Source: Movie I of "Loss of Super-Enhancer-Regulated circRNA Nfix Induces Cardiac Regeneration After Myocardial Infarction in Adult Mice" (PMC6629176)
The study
The authors lower or raise the level of circNfix, a circular RNA from the Nfix locus, in cardiomyocytes and in mouse hearts, and test what this does to cardiomyocyte proliferation and to the heart after myocardial infarction.

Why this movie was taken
It is one of a pair of live recordings of cultured cardiomyocytes isolated from 7-day-old (P7) mice, one with siRNA against circNfix (si-circNfix) and one with negative-control siRNA (si-NC). The file has no caption or label; from file order and the text it is probably the si-circNfix one, but this is not certain. Red is tetramethylrhodamine ethyl ester (TMRE), a fluorescent dye that labels mitochondria; there is no separate nuclear or cell-type marker. Single panel. The paper describes 24 h time-lapse imaging; the frame interval is not given, no clock or scale bar is visible in the frames supplied, and many frames in the file are repeats.

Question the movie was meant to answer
Do the labelled P7 cardiomyocytes divide or not during the recording?

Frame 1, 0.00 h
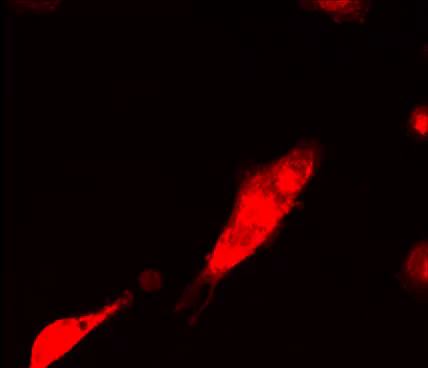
These heart muscle cells come from about the age when mouse cardiomyocytes leave the cell cycle. In the first postnatal week most replicate DNA once more but fail to complete cytokinesis, ending up binucleate, while mitochondria multiply to fuel contraction. The experiment asks whether changing circNfix, probably by knockdown here, lets such cells divide fully. TMRE is a cation drawn into mitochondria by their negative membrane potential, so it reports living, energised cells and outlines the mitochondria-filled cytoplasm. It shows neither chromosomes nor sarcomeres, and non-muscle cells also take it up, so cardiomyocyte identity rests on the isolation.

At the start, the central cell is polarised and well energised. TMRE is strong through its elongated body, and thin processes extend from one end, probably adhesions to the dish or retraction fibres. The cell is spread, with no mitotic rounding or cleavage furrow, which fits interphase. Its mitochondria are unevenly packed: a dense central mass, a compact cluster near the broader end, and a dimmer patch toward the processes that may be a nucleus excluding dye. I cannot count nuclei, or rule out two overlapping cells. The tapered neighbour is also strongly loaded and undivided. Division should appear as rounding, furrowing, and separation into two TMRE-filled daughters.

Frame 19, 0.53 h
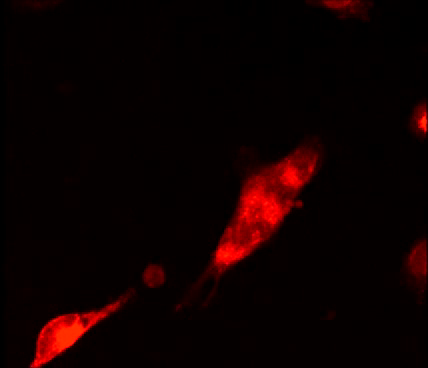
The central cell stays in an interphase-like state: it neither rounds up nor forms a furrow, and its spread, elongated shape persists. Its main movement is at the adhesive tail, where the thinner process shortens toward the body late in the interval while its partner stays extended, probably because one contact released. A small side protrusion now ends in a round bud, perhaps a membrane bleb, far too small to be a daughter cell.

TMRE falls in both main cells and several at the margins, but not in the small round body beside them. Bleaching or dye re-equilibration probably explains much of this; partial mitochondrial depolarisation is also possible, though the retained signal argues against collapse. With less saturation, the central cell shows three mitochondria-rich regions separated by dimmer zones. Either zone could hold a nucleus, so my earlier single candidate was too narrow. The neighbour shows a dense core and a dimmer crescent inside its edge, and also remains undivided.

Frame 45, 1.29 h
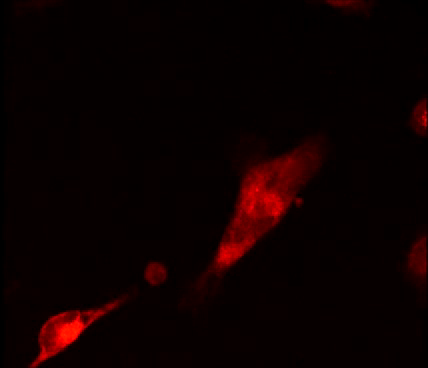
The central cell remains in an interphase-like state: it is still long, spread and tethered, with no rounding or furrow. Its main change is at the broad end, where the compact mitochondrial cluster loses contrast abruptly around 1 h and merges into a diffuse, weak signal by the end. The central and tail-side mitochondria stay distinct, so this is not whole-cell depolarisation. That end may have lifted or its mitochondria dispersed. A focus change is a strong alternative, because the tail processes blur too, and local loss of membrane potential cannot be excluded. Overall TMRE keeps falling, while the small round body changes little. The side bud persists but its stalk is no longer visible, consistent with a bleb pinching off.

The neighbour draws its body in from its outer tip, leaving a narrower process and a more rounded outline around the dim crescent. This probably reflects modest contraction or partial detachment. Early rounding is possible, but it keeps both processes and shows no division.

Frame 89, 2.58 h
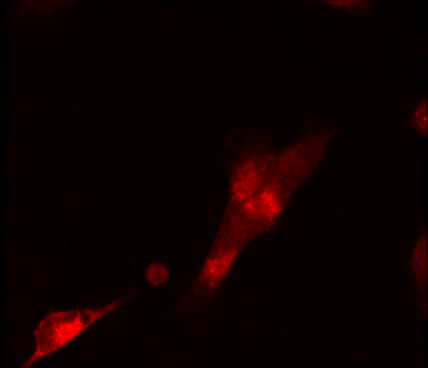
The central cell redistributes its mitochondria while staying spread. The central mass gradually resolves into two clusters, and by the end a thin, oblique dim line runs between them. The tail-side cluster shifts toward the tail, leaving a longer, dimmer stretch of cytoplasm behind it. Microtubule-based transport or slow stretching of the body probably does this. The line is not convincing cytokinesis: no rounding came first, and the outline shows no ingression from both sides. It could be a fold or a border between overlapping cells, a possibility strengthened by the deepening notch between the central body and the dim, broad-end arm.

The side bud meets the cell margin again by about 1.9 h, becomes a ragged edge, and is largely gone by the end, so it was probably retracted rather than pinched off as I suggested. The neighbour becomes more angular again and keeps both processes, which argues against early mitotic rounding. No division is visible.

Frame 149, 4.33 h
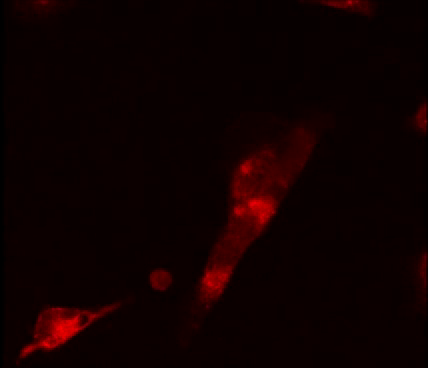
The central cell remains spread and interphase-like, but abruptly reorganises the mitochondria in one part of its body. The cluster nearer the broad end stays compact for most of the interval. Between about 4.0 and 4.3 h it gives way to a larger, mottled, dimmer area with one small bright remnant, while the adjacent cluster stays bright. Mitochondria probably spread out or moved in depth; local depolarisation is possible, and the distinct neighbouring cluster argues against a whole-field focus loss. The oblique line disappears as this happens, with no daughter separating, so it was not an advancing furrow. The notch beside the broad-end arm also smooths out, which makes a fixed border between two cells less convincing, though overlap is not excluded.

The neighbour keeps a small, sharply dye-free hole at the base of its inner process, probably a vacuole or lipid droplet, being too small for a nucleus. Its outer process shortens and thickens late, suggesting an adhesion released. Neither cell divides.

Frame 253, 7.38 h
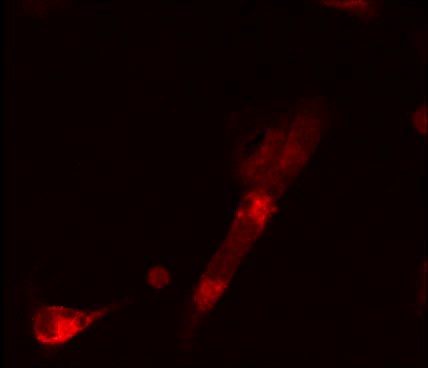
The central cell flattens and loosens its broad end while the rest of its body becomes a narrower, straighter tube. The last compact mitochondrial remnant there is gone by about 4.6 h. TMRE then stays weak and diffuse for hours beside a persistently bright cluster, so a brief focus change is an unlikely cause. Thinning of the cytoplasm or dispersal of mitochondria is more likely, though partial depolarisation remains possible. From about 6.3 h an irregular dye-free gap changes shape near this end's edge, perhaps a vacuole or an opening in the thin sheet. A lengthwise cleft also becomes clearer, reviving the possibility of overlapping cells. From about 6.6 h the bright cluster partly encloses a small dim oval, possibly a nucleus or a large vacuole. A small bud beside the cluster persists from about 5.3 h, probably a bleb.

The neighbour retracts its outer process by about 5.1 h and becomes teardrop-shaped around a dim oval, probably its nucleus. It then sends out a faint, thin process from its free outer corner from about 6 h, so it is changing where it adheres rather than simply letting go, and mitotic rounding is not supported. Neither cell divides.

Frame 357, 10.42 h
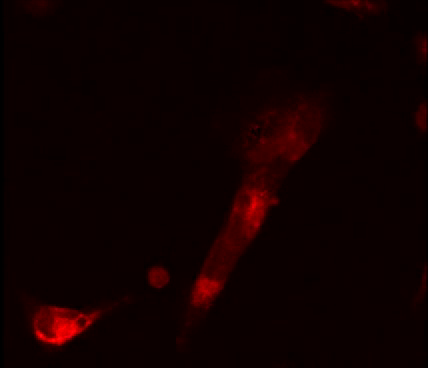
The central cell stays spread and interphase-like while its broad end separates visually from its tubular body. From about 9.4 h, a dimmer neck lengthens between the two, probably as cytoplasm stretches or mitochondria leave it. Cytokinesis is unlikely: no rounding preceded it, weak TMRE still bridges the neck, and the neck is about as wide as the tube. The broad end could still be a second, overlapping cell. Its lengthwise cleft fades near 7.8 h, shows again as a faint edge until about 9 h and is then lost, so that cleft was more likely a fold than a fixed cell border. The dye-free gap also disappears and then returns as speckles, which makes a stable vacuole unlikely.

The bright cluster elongates along the tube late in the interval, suggesting mitochondrial spreading, while the dim oval at its edge and the lateral bud persist.

The neighbour keeps its mitochondria around its dim oval, a perinuclear arrangement that fits interphase. Its new outer-corner process stays out through about 10 h, and its inner process remains anchored, so the cell is re-spreading modestly rather than detaching. Neither cell divides.

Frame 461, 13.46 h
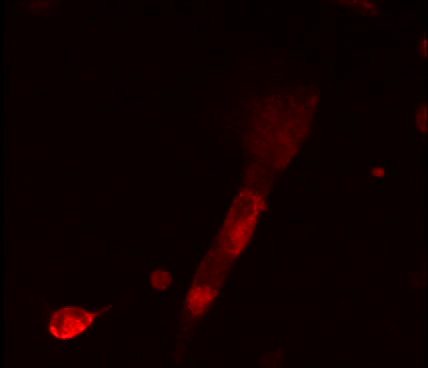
The neighbour loses more of its hold on the dish and compacts. Its outer-corner process fades by about 12.2 h, its inner process shortens after about 11.9 h, and its footprint shrinks by roughly 40% as it draws into a smooth oval with one short, thin tether. The small dye-free hole at the process base also disappears, perhaps hidden as the cell thickens. TMRE becomes denser in the smaller body, as packing the same mitochondria together would produce. Contraction or detachment is the likelier cause; mitotic rounding is now more plausible than before, but a dim patch still shows inside the mitochondria, and there is no furrow.

The central cell stays spread. Mitochondria in its bright cluster extend tailward and increasingly outline the dim oval at the cluster's broad-end side, which enlarges and is probably a nucleus. By 13 h this cluster has a sharp, spindle-like border, so it could be a separate cell lying over the tube. The broad end weakens and its dye-free gaps shift and then vanish, which fits a thin, changing sheet. The lateral bud lengthens, shrinks and re-forms, as a dynamic protrusion would. No division is visible.

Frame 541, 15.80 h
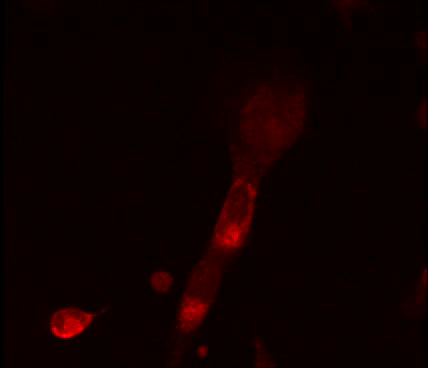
The central cell now has clearer internal order: mitochondria form a rim around a sharp dim oval, probably a nucleus, and gather densely at its tailward end. The tail cluster moves farther tailward, and the pale stretch between the clusters could hold a second nucleus. After about 15 h a shallow waist appears just tailward of the bright cluster, probably from stretching or at a border between overlapping cells. An early furrow is less likely: no rounding preceded it, the dim oval persists as expected in interphase, and weak TMRE crosses the waist. The broad end stays diffuse and dim. The lateral bud shrinks back by about 15 h; the small TMRE-positive body beside it at 14.25 h drifted in from elsewhere and moves on, so it is neither a shed bleb nor a daughter.

The neighbour stays compact with its tether for over two hours without a furrow. That weakens mitotic rounding and favours reduced adhesion. Neither cell divides.

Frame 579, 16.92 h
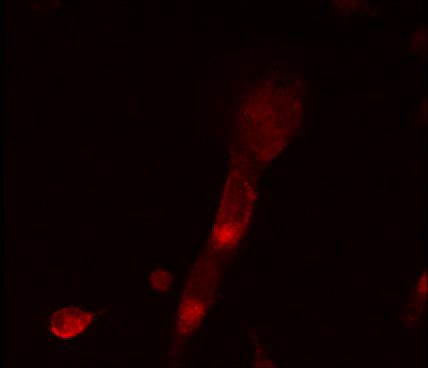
The central cell remains in interphase-like order and packs more of its mitochondria at the tailward end of the dim oval, leaving a thin rim around the rest. That oval keeps its place and its boundary, as an intact nucleus should, although TMRE cannot show the nuclear envelope. A small mitochondrial clump on the rim slides slightly tailward and by about 16.7 h bulges from the cell's side, probably a new small protrusion. The waist beyond the bright cluster does not deepen in over an hour, whereas a furrow usually closes within minutes to tens of minutes; this further weakens cytokinesis.

From about 16.4 h the broad end becomes more mottled and gains a rounder border facing the neck, as mitochondria probably draw back from the neck or the sheet retracts. Weak signal still bridges it, so this is not separation of daughters, but a second, overlapping cell becomes somewhat more plausible. The neighbour stays compact, tethered and undivided.

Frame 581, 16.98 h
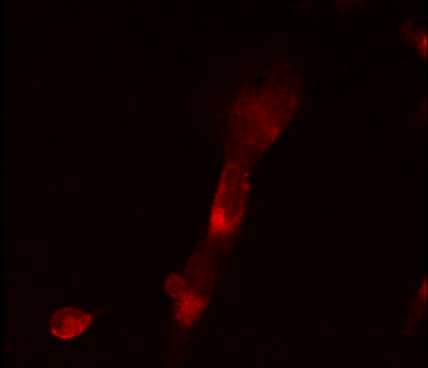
The central cell stays spread and interphase-like, but its body, mitochondria and surroundings change in one step just after 16.92 h. Marginal cells also jump while the neighbour stays put, so this is not a simple field shift. A gap in the recording is likely, and the speed of these changes cannot be judged.

The small round body, separate until now, touches the cell beside its tail cluster, with a dim centre inside a TMRE rim. It came from outside, so it is not a daughter; it is probably a loosely attached rounded cell or fragment that drifted into contact. The main cluster and its oval shift toward the broad end, and the brightest mitochondria now sit on one side of the oval's tailward end. The waist persists with weak TMRE across it, so no daughters have separated.

The broad end tapers smoothly into the neck again and its dye-free gap returns, so its rounder border at 16.92 h was weak support for a second cell. No cell divides.

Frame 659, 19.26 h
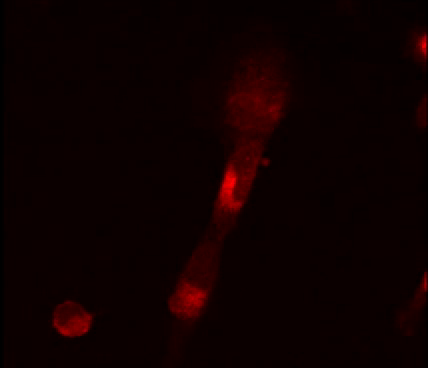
The central cell narrows its waist by about a third between 17.5 and 18.0 h and then holds it, while staying spread and interphase-like elsewhere. Much of this comes in one image step just before 18 h, when cells at the margin also jump, so another recording gap is possible. In that same step the dense cluster becomes a strip along one flank of the dim oval, the rim facing the broad end fades, the lateral protrusion becomes a round bud barely joined to the cell, and the small round body sinks into the outline of the tail cluster. Cell rotation or mitochondrial transport could rearrange the mitochondria; entry into mitosis is unlikely without rounding. By 19.26 h the strip hooks around the oval's tailward end. Weak TMRE still crosses the waist, so axial stretching remains likelier than cytokinesis, although a slow furrow cannot be excluded. The round body probably lies over or adheres to the tail; fusion or engulfment cannot be shown.

The neighbour rounds further, nearly losing its tether, with mitochondria crowded beside a dim area. Its average TMRE has fallen by nearly half since about 14 h, while the central cell's bright clusters have not dimmed. Detachment with partial depolarisation or injury is plausible, though lifting out of focus may contribute. Neither cell divides.

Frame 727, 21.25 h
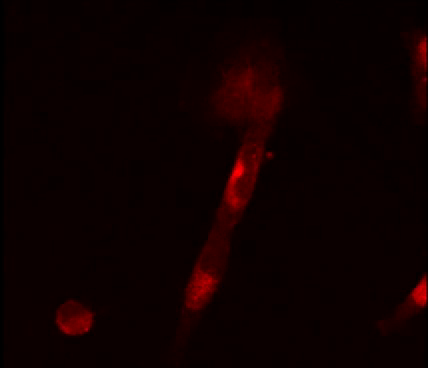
The central cell slims on both sides of its waist while the waist itself keeps its width, probably because tension along its axis or weaker side adhesion draws the body in. The tail-side bulge persists through about 20.8 h and is drawn into a granular, lengthwise cluster by 21.0 h, leaving the tail segment about a fifth narrower. The waist consequently looks shallower without reopening, and TMRE across it rises, as if mitochondria-bearing cytoplasm had flowed back in. A constriction held for three hours without closing is unlike a normal furrow, but it could still be an arrested one.

Mitochondria frame a dim oval near the tailward end of the main segment again from about 20.5 h. It is smaller than the oval seen before 18 h and was poorly outlined in between, so it may be the same nucleus turned or shifted, but this is not certain. The broad end shifts sideways and forms a sharper shoulder above a narrower neck, as a thin sheet might when partly retracting; a second, overlapping cell remains possible. The lateral bud looks separate but stays alongside, so it has pinched off or kept a thin, unseen tether.

The neighbour stays round and dimmer, without a furrow, for two more hours, favouring detachment over mitosis. Neither cell divides.

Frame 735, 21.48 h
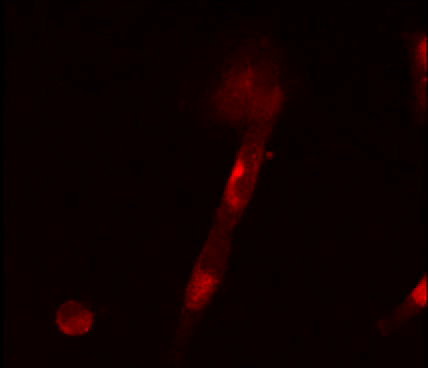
Nothing about the cells can be learned from these 14 minutes, because no new image of them appears: the file is repeating the view from 21.25 h. New images come only about every 15 minutes on this clock. That is frequent enough to catch rounding that lasts an hour or more, but a faster step could fall between images.

Across the recording so far, the central cell has moved mitochondria, stretched, formed a persistent waist and shed or extended small protrusions, but has shown no rounding or separation of daughters. The neighbour has rounded for hours without dividing, which still favours lost adhesion. Two undivided cells cannot settle which siRNA was used: this outcome would be expected of most control P7 cardiomyocytes, but even if circNfix knockdown promotes division, many treated cells might not divide within a day. TMRE also cannot exclude DNA replication or nuclear division without cytokinesis.

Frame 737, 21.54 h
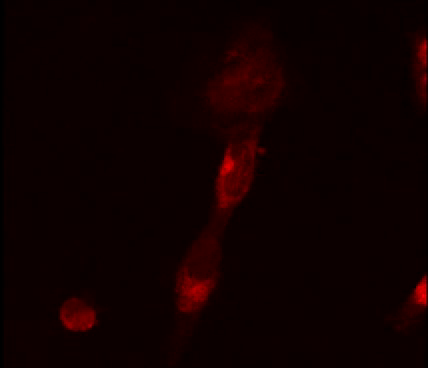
The central cell now shows two plump segments joined by a thinner bridge. The bridge is about a fifth narrower than the waist was, but the larger change is in the tail segment, which appears about a third wider. This comes in one image step in which the neighbour is displaced, the marginal cells shift and the background brightens, so the recording was probably interrupted, refocused or adjusted; part of the new shape may reflect that, and the speed cannot be judged. In the main segment, thread-like mitochondria ring the dim oval; in the tail segment, they cup a larger pale area, strengthening the case for a second nucleus. This could be one binucleate cell stretched between its nuclei, or two cells joined or overlapping end to end. Late cytokinesis deserves more weight than before, but no rounding was seen and weak TMRE still crosses the bridge.

The broad end loses its shoulder and its neck dims, without clear separation. The bud moves with the cell's flank and nearly touches it, favouring a tether. The neighbour stays round and undivided.

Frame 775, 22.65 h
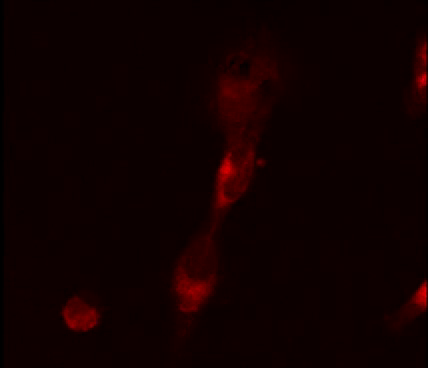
The central cell draws the bridge between its two segments into a finer strand, thinning it by about another quarter between about 22.0 and 22.5 h. In the tail segment mitochondria still cup the pale area. In the main segment they now frame two dim areas, the oval at the tailward side and a smaller one toward the neck, with a dense cluster between them. Each half therefore probably keeps at least one nucleus, and the main one could hold two, although a vacuole would also exclude TMRE. Weak TMRE crosses the strand, so separation is not shown. Opposed pulling by two adherent ends, or two touching cells moving apart, would explain this best. A late cytokinetic bridge remains possible, but without seen rounding or chromosome separation, even a break here would not by itself prove division.

The broad end dims at its outer part and reopens dye-free gaps by 22.5 h, while weak signal refills its neck. This reversal makes the dim neck at 21.54 h poor evidence for separation, and fits a thin, shifting sheet.

The neighbour stays round, its mitochondria leaving a dim crescent at one edge, perhaps an off-centre nucleus or a bleb. It shows no furrow.

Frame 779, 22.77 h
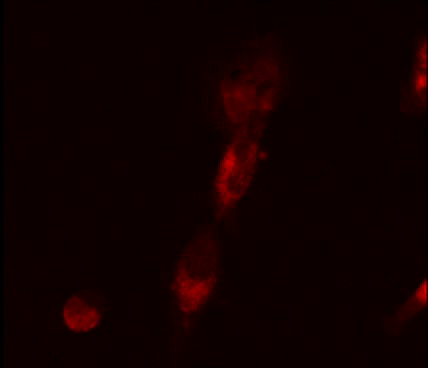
The two segments of the central cell now separate, at least in their energised cytoplasm. The fine TMRE-bearing strand is intact in one image and replaced by a dark gap between two tapered ends in the next, about 15 minutes later. The main segment and its bud move slightly toward the broad end while the tail segment stays put, as if a bridge under tension had given way. A thread emptied of mitochondria could still connect them.

Each half keeps its mitochondria polarised around a dim area that is probably a nucleus, so both look viable. This could be abscission, the splitting of a stretched binucleate cell, or two touching cells pulling apart. The break falls near the waist present since about 15 h. In fibroblasts, tension alone can rupture a long-delayed cytokinetic bridge (PMC5823655), so slow stretching does not rule out a division. However, dividing human stem-cell-derived cardiomyocytes roll up during mitosis, whether they start with one nucleus or two (PMC8880351), and no such rounding was seen here, so mitosis is not shown.

The broad end stays joined by weak signal, and the neighbour remains round and undivided.

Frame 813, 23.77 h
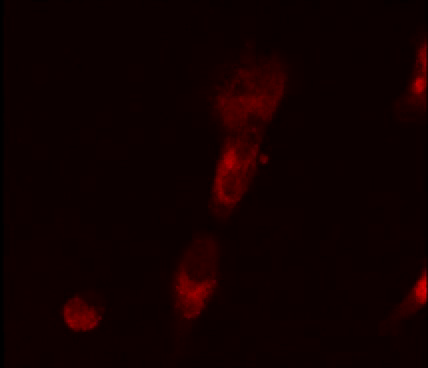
The two segments stay apart for a full hour and draw back their facing ends, which makes a lasting break in mitochondria-bearing cytoplasm more likely than a momentary loss of signal. Both tips are tapered at 22.77 h and blunt by about 23.3 h, and the gap between them nearly doubles while the segments themselves hardly move, as expected when released ends recoil and their cortex rounds off. A thread without mitochondria could still link them. Retraction would follow abscission, tearing of a binucleate cell or parting of two touching cells, so it does not show which occurred.

Each half stays energised. In the main segment, a dense mitochondrial cluster lies between a smaller, clearer oval and the second dim area toward the neck, perhaps two nuclei or a nucleus and a vacuole. In the tail segment mitochondria still cup the pale area, while the few in the tail process fade or withdraw.

The broad end becomes more mottled and its neck refills, so a thin, connected sheet still fits, though overlap is possible. The neighbour remains round and undivided.

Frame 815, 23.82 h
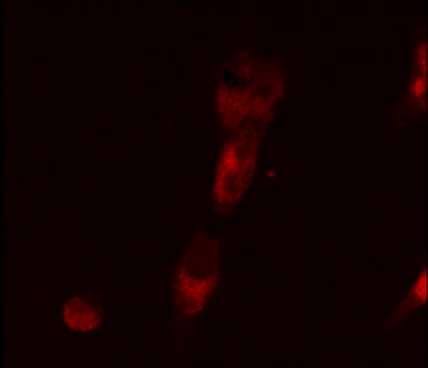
The two segments stay separate and energised, while the bud moves farther from the main segment's flank and tailward along it. It moves although that flank hardly does, so it has probably pinched off, or hangs on a longer unseen tether; this weakens the short tether I favoured at 21.54 h. The change is one ordinary image step, about 15 minutes.

The broad end reopens a sharp dye-free gap near its outer edge, while TMRE fills its neck more evenly. This again fits a thin sheet that opens and closes, rather than a stable vacuole or a second cell pulling away.

Mitochondria still frame the oval in the main segment and cup the pale area in the tail segment, so both probable nuclei persist. The facing tips do not rejoin, and the gap widens slightly again, leaving abscission, tearing and parting of touching cells unresolved. The neighbour remains round and undivided.

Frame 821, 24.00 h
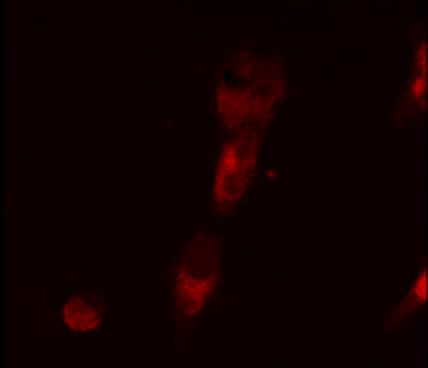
The last 11 minutes add no new image of the cells, only repeats of the view at 23.82 h. The two segments end the recording apart and energised. Mitochondria ring the oval in one and cup the pale area in the other, so each probably keeps a nucleus. The neighbour stays round and undivided, as it has for hours, dimmer than before but still holding TMRE, which still favours lost adhesion over mitosis.

My 21.48 h summary of two undivided cells no longer holds: the central body has become two, with no sign of rejoining for over an hour. The authors may count this as a division, and it would fit circNfix knockdown. In the paired recording the well-labelled central cell instead keeps its shape and one framed nucleus-like oval for the whole day, as a control might, although neither file states its siRNA. However, I saw no rounding or chromosome segregation, and the waist changed over hours before it broke. Late abscission, splitting of a binucleate cell and parting of two touching cells therefore all remain possible. A nuclear marker and a midbody marker such as Aurora B would help tell them apart.

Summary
TMRE accumulates in energised mitochondria, so it shows where these P7 cells keep their mitochondria, but not their chromosomes or sarcomeres. The central cell starts elongated and spread (0.00 h). Early loss of TMRE is probably partly bleaching or dye re-equilibration. By 7.38 h the cell has a flat, weakly labelled broad end and a narrow tube with two mitochondrial clusters, probably through cytoplasmic stretching and mitochondrial transport. A small dim oval beside one cluster appears at about 6.6 h and is well framed by about 13 h, probably a nucleus. A slight waist appears between the clusters from about 15 h, narrows by about a third between 17.5 and 18.0 h, and holds that width to 21.25 h. After a likely interruption it is thinner at 21.54 h, becomes a strand by 22.54 h and shows a gap at 22.77 h. The two segments stay apart and energised to 24.00 h while the gap widens as their tips draw back. Each has a probable nucleus; the main one shows two dim areas and stays joined to the broad end. The neighbour swaps one process for another, then loses both, shrinks and rounds up after about 12 h, and loses nearly half its TMRE signal between about 14 and 18.5 h, without dividing.

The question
Partly. One central body, apparently continuous at the start, becomes two energised segments that stay separate for over an hour (21.54, 22.54, 22.77 and 24.00 h). The authors may count this as division. The neighbour does not divide, and in the paired recording the central cell keeps one undivided body for the whole day, as a control might. I saw no mitotic rounding or chromosome segregation, and the waist changed over hours. Dividing human stem-cell-derived cardiomyocytes roll up in mitosis (PMC8880351), so late abscission, splitting of a binucleate cell and parting of two touching cells all remain possible. New images come only about every 15 minutes, and jumps near 17, 18 and 21.5 h may hide brief steps; a thread without mitochondria could still link the halves. Cardiomyocyte identity rests on the isolation. With so few cells and unlabelled files, the pair cannot establish a circNfix effect.

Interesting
1. The central body splits while mitochondria still surround apparently intact nuclei. Adhesive ends may have pulled a binucleate cell apart, as in the crawling-driven, cell-cycle-independent division of mutant Dictyostelium (PMC2645504), or ruptured an old cytokinetic bridge, as tension does in fibroblasts (PMC5823655). In that fibroblast study, binucleate cells without a furrow did not split this way. My confidence is low. Imaging a nuclear marker, a membrane marker and Aurora B from the start, with and without myosin II inhibition, would separate these from mitosis or two touching cells.

2. The broad end loses its compact mitochondria by about 4.6 h and stays weakly labelled, while the perinuclear clusters remain bright. The regional difference is clear; its cause is not. Thinning, dispersal or partial depolarisation could explain it. A potential-independent mitochondrial marker with TMRE, imaged in three dimensions, would distinguish them.

3. The neighbour rounds over many hours and its average TMRE falls by nearly half from about 14 to 18.5 h, while the central cell's bright clusters do not dim. It then holds that lower level. Weakened adhesion is fairly likely, with partial depolarisation or slow injury alongside; a shift out of focus could contribute, and mitotic arrest is possible. Adhesion and chromatin markers, with a viability dye, would test this and show whether it depends on circNfix.

